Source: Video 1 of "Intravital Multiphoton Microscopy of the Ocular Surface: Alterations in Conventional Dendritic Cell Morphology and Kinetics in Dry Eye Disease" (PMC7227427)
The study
The authors image the eye surface of living, anaesthetised transgenic mice to measure the 3D shape and motility of conventional dendritic cells (cDCs), and their relation to nerves, in naïve mice and in mice with dry eye disease induced by a low-humidity chamber.

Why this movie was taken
It is the untreated (naïve) example for the limbus, the border of the cornea; the text calls the region limbus/peripheral cornea. The mouse is a 6- to 8-week-old CD11c-YFP × Thy1-YFP female. Yellow is YFP, present in both CD11c+ cDCs and Thy1+ nerves, which the authors tell apart mainly by morphology; not all nerves express it. Blue is second harmonic generation from collagen. White arrows were added by the authors to point out particular cells. Single panel. Scans were taken every 30–60 s (exact interval not given for this movie); the printed clock runs from 0:00:00 to 0:30:37. Scale bar 50 µm.

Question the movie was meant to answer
Do cDCs in the limbus of a naïve mouse move, and if so how far and in what manner?

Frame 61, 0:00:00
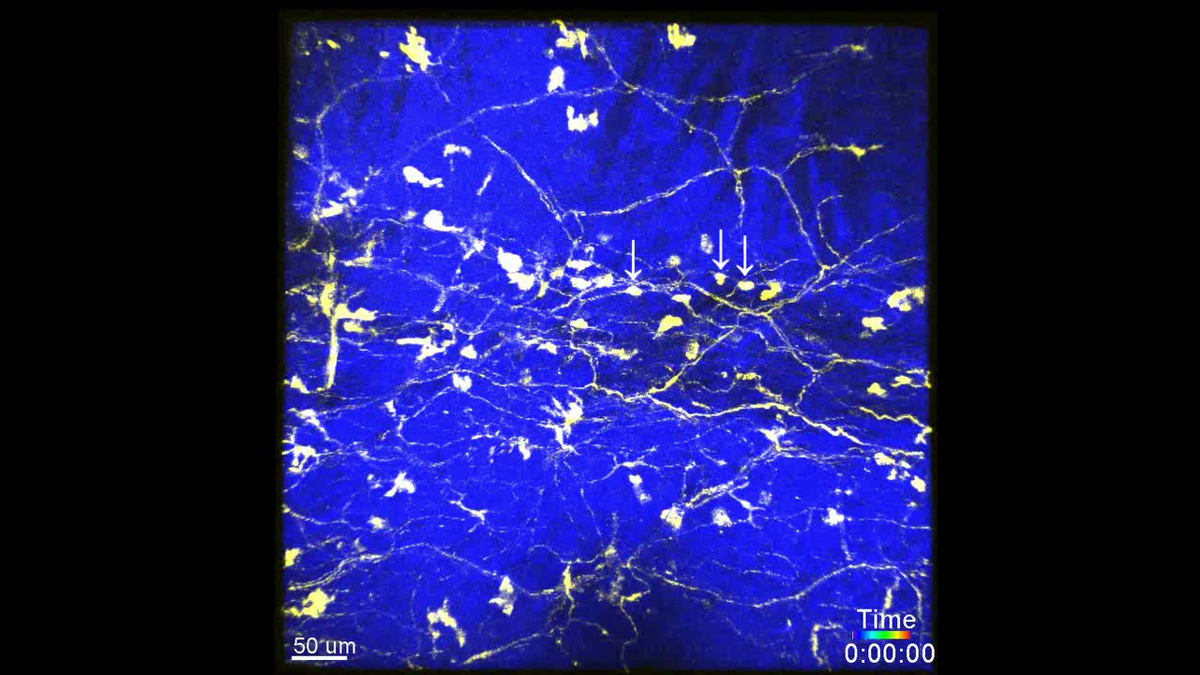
The limbus, where the cornea meets the conjunctiva, is a guarded border: resident conventional dendritic cells sample antigen here and, in other tissues, carry it through lymphatics to lymph nodes when activated. They share the tissue with sensory nerves, and neuropeptides from such nerves can influence dendritic cells elsewhere. In this mouse YFP marks both CD11c+ cells and Thy1+ axons, so shape must separate them, and CD11c can also be expressed by some macrophages. Second harmonic signal shows the fibrillar collagen around them. The experiment asks whether these cells hold position or patrol when no disease has been induced, giving a baseline for dry eye.

At the start, the tissue is already well populated. Many cell bodies are separate and scattered, and some cluster along a band rich in nerve fibres. Their shapes differ: some extend several short, thick processes, as expected of cells probing their surroundings, while others are compact, including the three arrowed cells, roughly 10–15 µm across. Thin axons branch and join into a continuous network, with no obvious sign of damage. The arrowed cells lie beside or over fine fibres, but a flattened view cannot prove contact. Compact shape may suit migration, yet a single time point cannot show whether any cell is moving.

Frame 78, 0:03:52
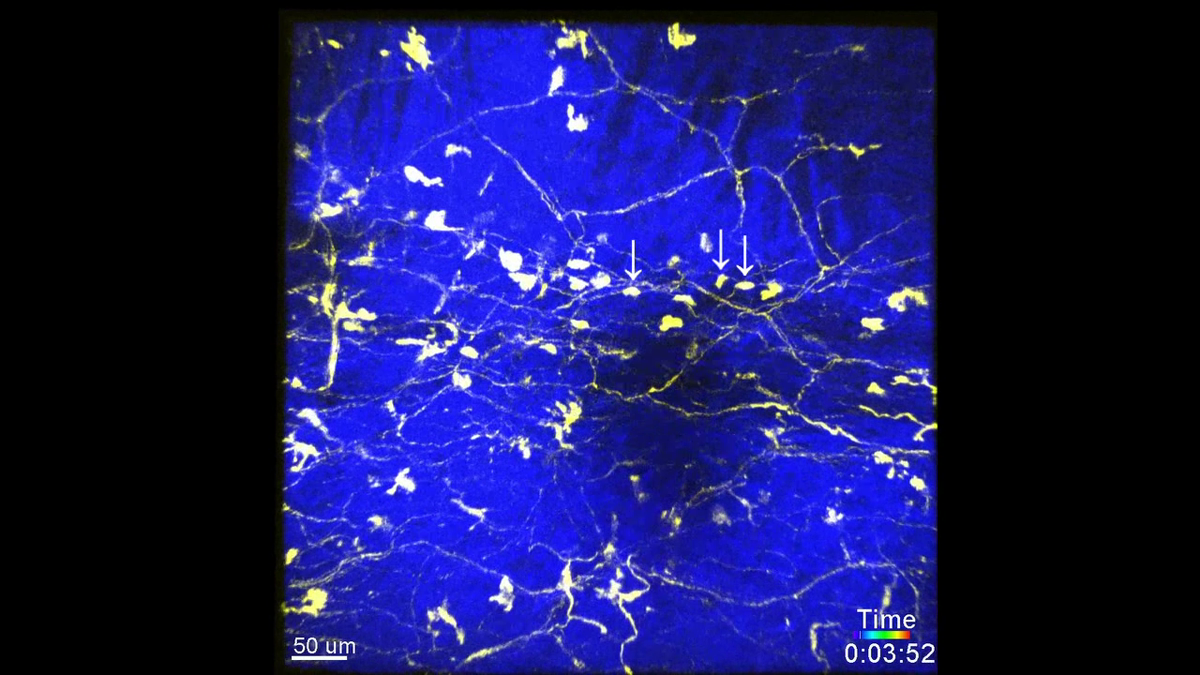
Over these first four minutes the limbal dendritic cells mostly hold their ground. The three arrowed cells stay within about 2 µm of their starting places beside the same fibres, with only slight changes of outline, so none has begun to migrate measurably. The axon network also keeps its layout, making it a useful fixed reference. The opening image is held until about 1:23, so only the later part can show movement.

Staying put does not mean inactive. One isolated cell away from the nerve-rich band, broad and several-pronged at the start, loses a whole side lobe between about 1:23 and 1:56, narrowing from roughly 30 to 20 µm while its body stays in place. Actin remodelling could withdraw a process this fast, and epidermal dendritic cells in skin sample by moving their dendrites while their bodies stay still (PMC2583051). However, the lobe hollows and fades where it lies, leaving faint specks, rather than visibly sliding into the body, so a tilt or a small change of depth is equally possible.

The fading of cells and axons beyond the band is not cell loss: collagen signal dims with them as a shadow passes, and cells it uncovers reappear.

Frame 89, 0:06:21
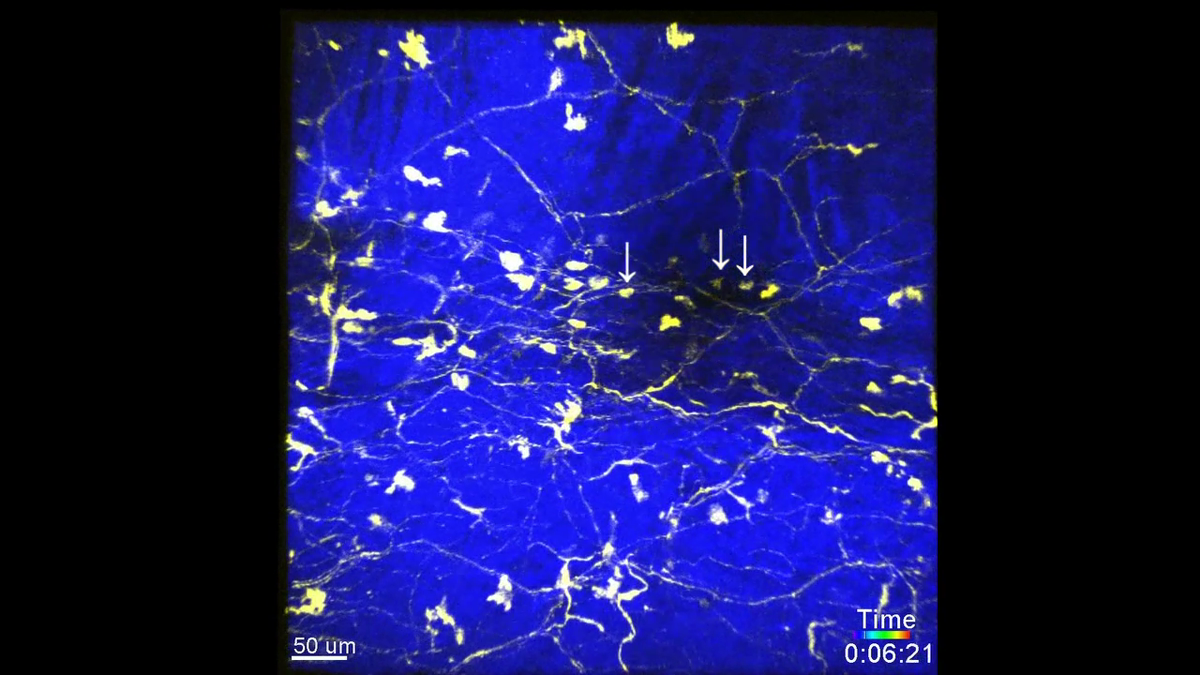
One compact dendritic cell, the arrowed cell nearest the clustered cells, may have begun to move. It slides about 5 µm toward the cluster, mostly in a short step soon after 4:25, then stays put. Neighbouring cells and fibres shift only 1-2 µm the same way, so perhaps 3-4 µm is its own movement. The cell remains beside the same fine fibre and puts out no obvious long process. A brief actomyosin-driven crawl is plausible, but so small a step could also be a change of shape or tilt, so directed migration is not established.

The other two arrowed cells stay in place. Their fading is not a loss of CD11c-YFP expression, because the collagen signal around them dims too as the shadow shifts over them. Below the band, axons and cells brighten again at their old positions, supporting the earlier reading. Most of the population therefore remains sessile, with no sign of a coordinated response.

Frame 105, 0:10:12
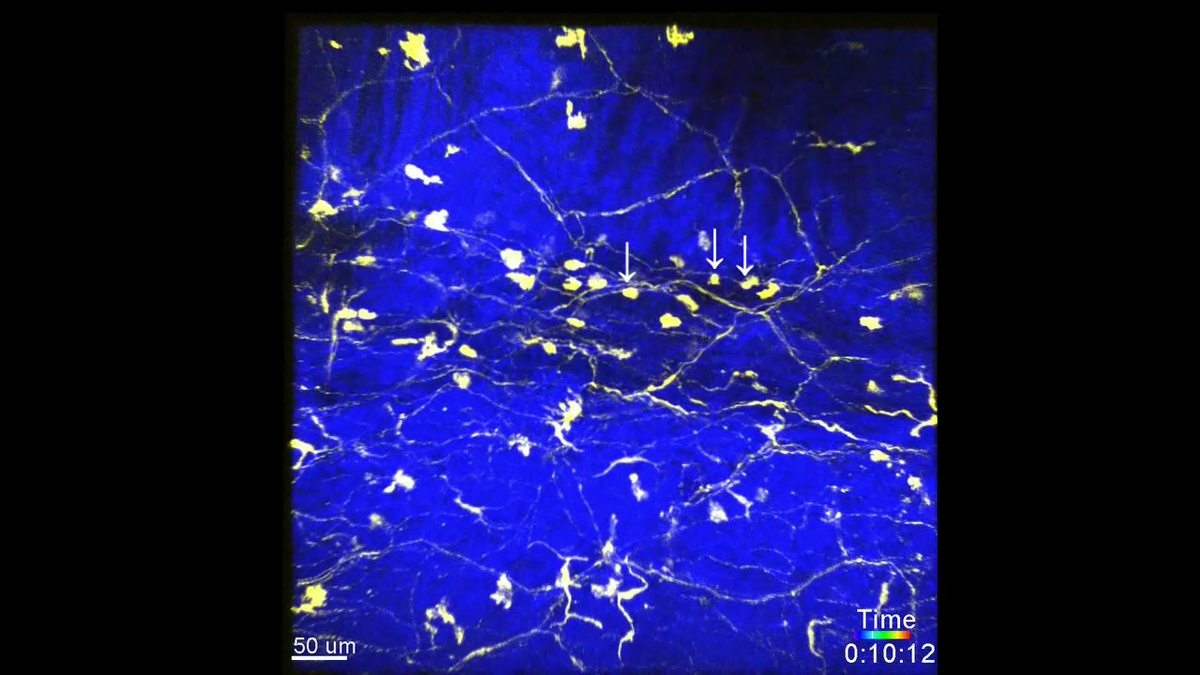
The arrowed dendritic cells are not frozen, but they jostle within a cell's width rather than travel. The cell nearest the cluster has drifted back about 3 µm, undoing much of its earlier slide, so the possible start of a crawl I noted now looks more like a wobble or shape change. The other two edge apart by roughly 5-7 µm. The one farther from the cluster becomes more irregular and spreads toward an unarrowed neighbour, until the two nearly touch in this flattened view, while the middle cell shifts about 3-5 µm the other way and rounds up. Nearby axon branch points hold to within 1-2 µm, so tissue drift alone cannot explain opposite motions, though the lifting shadow may exaggerate the spreading.

Local actin-driven protrusion and retraction is the likely cause, probably close-range sampling. The axons fading toward the far corner dim together with collagen, so nothing suggests nerve loss.

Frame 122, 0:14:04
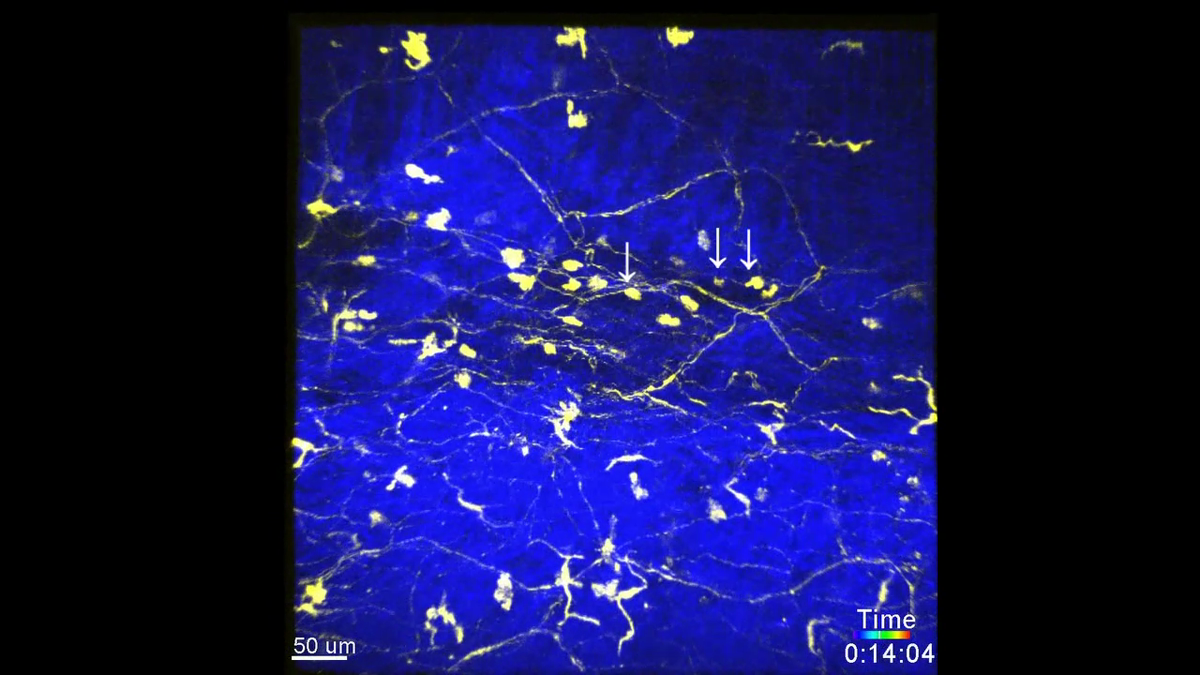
The limbal dendritic cells move little: over another four minutes, no arrowed cell moves by even its own width. The cell nearest the cluster edges about 2 µm away from it while the fibres beside it hold within 0.5 µm, the same direction as in the previous interval but too small a step to call migration. The farthest cell gathers from its irregular spread into a more compact, lobed body and edges about 5 µm toward its unarrowed neighbour, so the two still nearly touch. Probably it is redistributing its cytoplasm through local actin remodelling, though slow crawling would look the same, and an exchange between the cells cannot be inferred.

The middle cell shrinks to a small, dimmer spot, mostly late in the interval, slightly back toward the farthest cell. It may have changed depth, but several unarrowed cells and axons also fade while cells in the far corner brighten in place. That mix suggests a small shift in imaging depth rather than death, departure or lost CD11c-YFP expression. The larger branched cells keep their bodies in place, but one with long arms, across the band from the isolated cell, shortens two of them by 3-4 µm where collagen hardly dims, so resting cells here may still be remodelling their processes.

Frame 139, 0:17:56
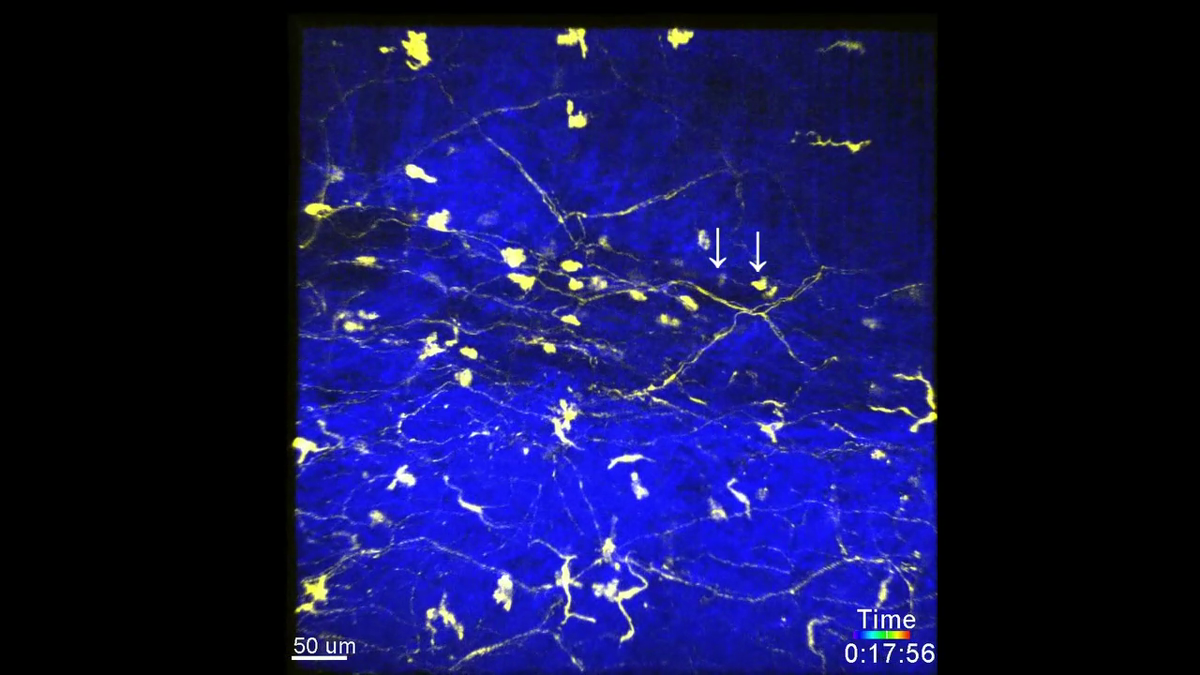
The arrowed dendritic cells creep by a few micrometres without leaving their neighbourhood. The one nearest the cluster slips gradually about 4 µm farther away from it, so it now sits past its starting place. The farthest cell's body shifts 4-5 µm toward its unarrowed neighbour, which moves only 1-2 µm, while the nearby axon fork holds still.

The farthest cell has now shifted the same way in three successive intervals, so slow crawling is more plausible than I allowed earlier. However, its far side now withdraws more than its front advances, and actomyosin contraction could give the same shift. The pair appears to touch, but contact in depth is unproven.

The middle cell is now only a faint spot close to where it was, and its fate cannot be judged. Several other cells, a process-like strand beside a multipronged cell and many fine axons fade without moving, and collagen dims over part of the area, so changing depth or light is likelier than nerve loss. Where collagen hardly dims, the branched cell with long arms shortens them by a further 4 and 7 µm while its body stays bright, which fits true retraction, although a slanting arm leaving the imaged depth would also appear to shorten.

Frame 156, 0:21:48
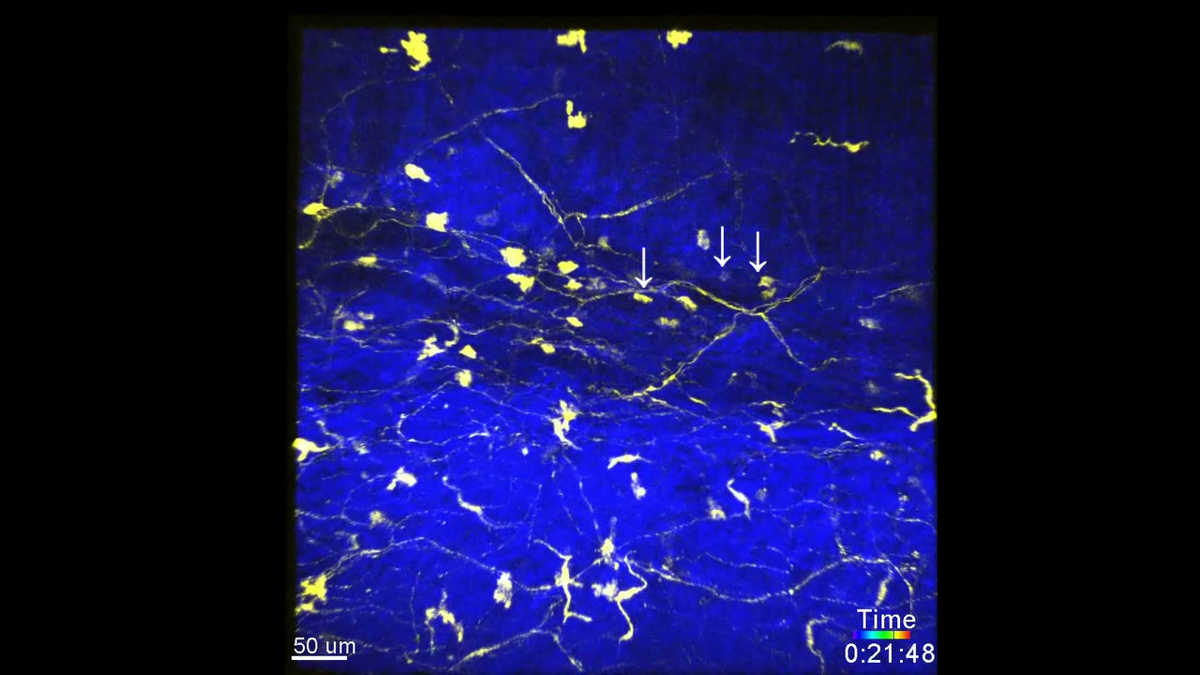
Two of the arrowed dendritic cells now look more like slow crawlers than cells merely jostling in place. The one nearest the cluster keeps moving away from it, by another 4-5 µm, mostly after about 19:20, and stays along the same fine fibre. Since the next unarrowed cell along the band holds within 1-2 µm, and cells within the cluster shift 2-3 µm in differing directions, tissue drift cannot explain this. Repeated intervals in one direction weaken my "wobble" reading, though about 1 µm per minute is slow and along-fibre guidance is only a guess.

The farthest cell shifts about 5-6 µm, so it now sits alongside its unarrowed neighbour rather than behind it. Low-level actomyosin contraction and protrusion is probable, but the cell has also dimmed, so a tilt or depth change may contribute, and contact remains unproven.

The middle cell stays too faint to judge. The larger cells keep their bodies in place, so there is no coordinated mobilisation, but their shapes are not fixed. One elongated cell, on the isolated cell's side of the band, draws in its tail, shortening from about 33 to 26 µm while its body stays bright and still, as expected of process retraction.

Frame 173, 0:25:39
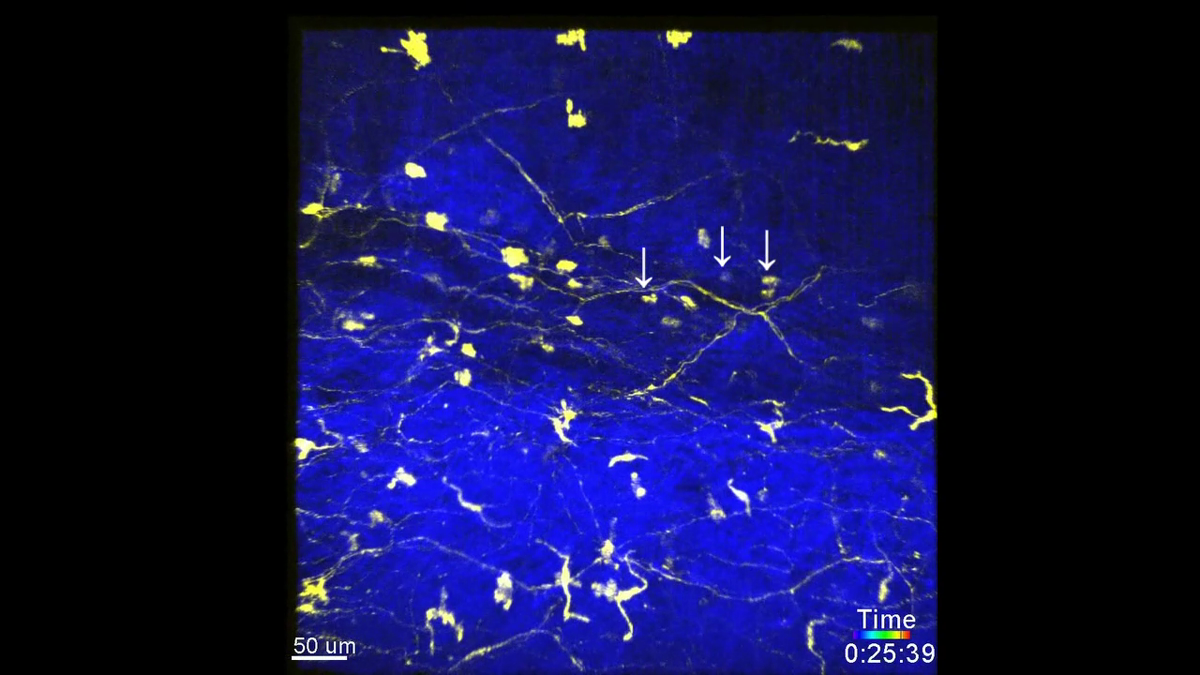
The arrowed dendritic cell nearest the cluster is now best described as crawling slowly. It moves another 7-8 µm away from the cluster, more than half of it around 23:00-23:40, while its next unarrowed neighbour shifts under 1 µm and the axon fork holds still, so the gap between the two cells narrows. Three successive intervals in one direction add up to about 15 µm, about its own width and well past its starting point, which replaces my earlier reading of a wobble. Its body is smaller and more irregular, as repeated protrusion and rear contraction could produce, though partial loss of focus could contribute. It still follows the fine fibre, but guidance by it is unproven.

The farthest cell edges another 3-4 µm the same way while its neighbour stays put, so it is probably sliding past rather than docking.

The larger cells hold their bodies in place while their processes change. The multipronged cell at the edge of the band shows fewer and shorter prongs, and the elongated cell finishes drawing in its tail, ending near 22 µm long. In the opposite sense, a thin process comes to link a large cell near the edge of the field with a bright spot lying some 15 µm from it. Some cells and many axons dim without shifting, so changing depth may add to the apparent shortening, but opposite changes in different cells suggest real process remodelling too.

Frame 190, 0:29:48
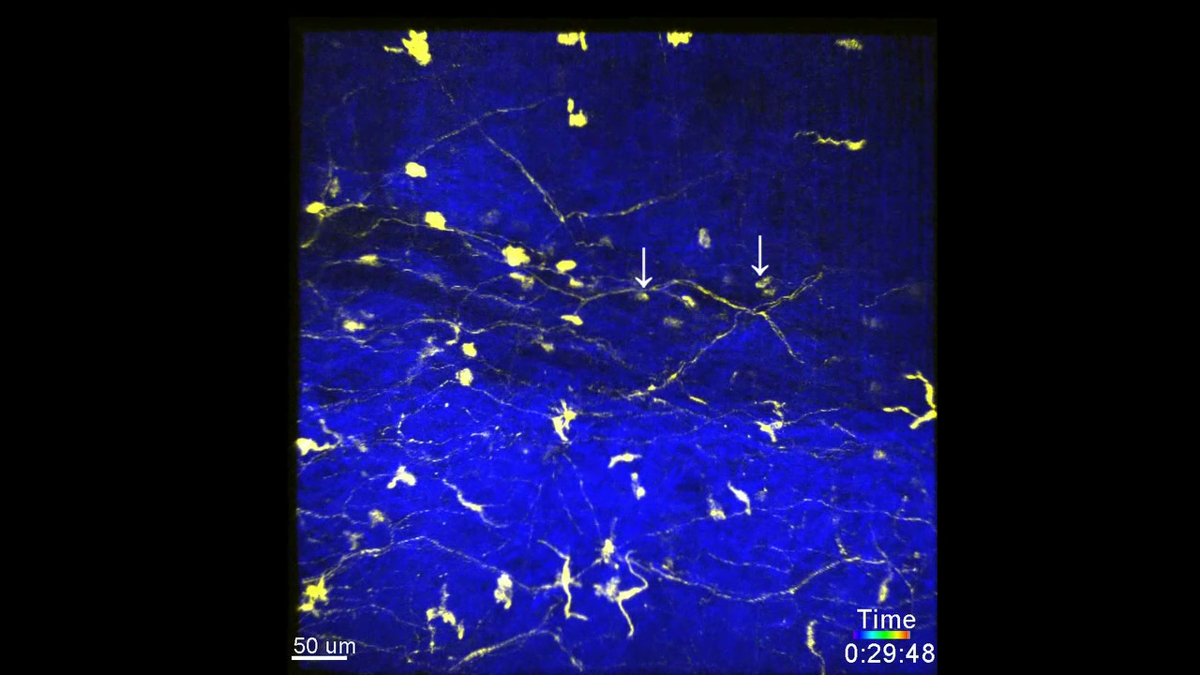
Both arrowed dendritic cells that had been crawling now turn back. The one nearest the cluster had moved steadily away for almost 19 minutes, about 20 µm at roughly 1 µm per minute; its centre now slips 6-7 µm back toward the cluster, mostly between about 26:50 and 28:40, while its unarrowed neighbour and the fibre beside it hold still. Its far side withdraws more than its near side advances, and it fades, so contraction or a slide out of focus could account for part of the shift.

The farthest cell reverses more clearly. It reaches its farthest point near 26:45, then from about 28:00 it pushes out a new lobe on its former rear side, which grows within about a minute while the old front dims, so its centre moves some 6 µm back past a stationary neighbour. This looks like a cell swapping front and rear, as actin-driven protrusion can do, and it argues against docking, although the dimming leaves room for a tilt.

The middle cell's place still holds a very faint spot, so it may have sunk out of focus rather than left. The bodies of the larger cells stay put, and the thin process linking one of them to its outlying spot strengthens. The population remains largely sessile, with small turns and process changes in individual cells.

